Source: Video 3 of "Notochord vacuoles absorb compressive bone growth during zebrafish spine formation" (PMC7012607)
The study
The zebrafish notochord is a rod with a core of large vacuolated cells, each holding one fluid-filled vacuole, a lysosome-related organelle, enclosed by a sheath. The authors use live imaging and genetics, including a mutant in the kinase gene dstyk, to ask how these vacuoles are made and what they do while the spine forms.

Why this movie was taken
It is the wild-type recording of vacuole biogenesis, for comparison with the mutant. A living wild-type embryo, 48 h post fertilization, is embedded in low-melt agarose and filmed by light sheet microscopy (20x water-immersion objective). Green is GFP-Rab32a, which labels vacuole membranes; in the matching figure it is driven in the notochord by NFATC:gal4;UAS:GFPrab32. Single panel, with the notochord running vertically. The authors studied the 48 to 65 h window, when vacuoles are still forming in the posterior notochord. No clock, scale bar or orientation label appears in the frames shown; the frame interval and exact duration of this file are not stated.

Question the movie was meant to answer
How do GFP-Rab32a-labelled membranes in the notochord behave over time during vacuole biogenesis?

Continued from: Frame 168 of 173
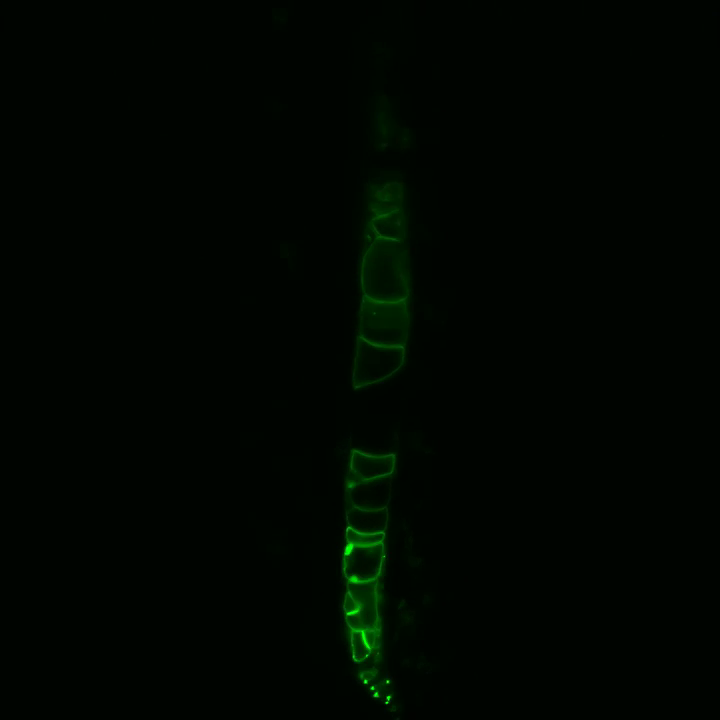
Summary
Notochord core cells each inflate a fluid-filled vacuole against a resisting sheath, which stiffens the axis; in other work, Rab32a-dependent trafficking supplies the vacuole membrane (PMC6981171). The film starts at 48 h post fertilization, but its interval is unstated, so I use frame numbers. It holds only 29 distinct time points, each repeated for about six frames.

At frame 1, cells ran from large anterior vacuoles through flattened ones to compact Rab32a-rich bodies posteriorly. Between frames 18 and 54, lumens with distinct rims replaced many of these bodies in the transition zone, while a small compartment ahead of the large vacuoles brightened; by frame 84 it had flattened into a sheet. The boxy vacuole's outline roughly doubled by frame 132, growing more slowly after about frame 96, while the narrow vacuole ahead of it lost about a quarter of its own outline after frame 66. Large anterior vacuoles gained about a tenth between frames 72 and 114. From frame 108, two young lumens behind the boxy vacuole lost the boundary between them and by frame 156 looked continuous. After frame 132 the boxy and large anterior outlines shrank slightly together, probably by tilting. The most posterior cells still lacked large lumens at frame 168. The notochord moved tailward about one and a half times as far as the tissue beside it, so embryo drift alone does not explain the shift.

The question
The movie answers this partly. Rab32a-labelled membrane goes from compact, bright bodies to thin rims around lumens, progressing tailward unevenly from cell to cell (frames 1, 54 and 96). Some labelled bodies stay mobile beside vacuoles long after a lumen forms (frames 54 to 168). This fits membrane-rich precursors filling with fluid.

The route is only partly resolved. The best fusion candidate is the lost boundary between two young lumens (frames 108 to 156), but an oblique membrane could look similar. In the companion wild-type recording, a ring sits beside a vacuole for a long time and then opens into it in one step, so delayed fusion does occur. In the companion mutant recording, several separate rings remain side by side in many places to the end, which its caption attributes to impaired fusion of carriers with the main vacuole. In this film, focus changes can mimic appearance, loss or hollowing, so membrane delivery, precursor swelling and lumen fusion remain possible together.

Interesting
Rab32a-rich bodies in the boxy vacuole's cell cluster and separate without matching growth (frames 96 to 168). They could be recycling endosomes, or bodies inside the lumen. I am confident they rearrange, but not of their location. Fast volumetric imaging with plasma-membrane, endosomal and lumen markers would tell.

The notochord slides tailward past adjacent tissue, and a punctum at the boxy vacuole's outer edge lags with that tissue (frames 96 to 144). In other embryos, anterior vacuole expansion pushes notochord cells posteriorly and uninflated tail cells resist (PMC8327291). The zone of clear vacuoles lengthens while the row from the unlabelled stretch to the tail end barely does, so lumens may be replacing other space before driving elongation. My confidence in the sliding is moderate, because only one plane is shown. Labelling somite boundaries and blocking vacuole acidification would test it.

A wedge-shaped compartment indents a young vacuole (frames 84 to 168), and another vacuole is notched beside the unlabelled stretch (frames 72 to 132). Neighbours may be pressing in, or one cell may hold several compartments yet to fuse. The shapes are clear but the cause is not. A ubiquitous membrane marker would show which compartments share a cell, and a lumen dye would show when they join.

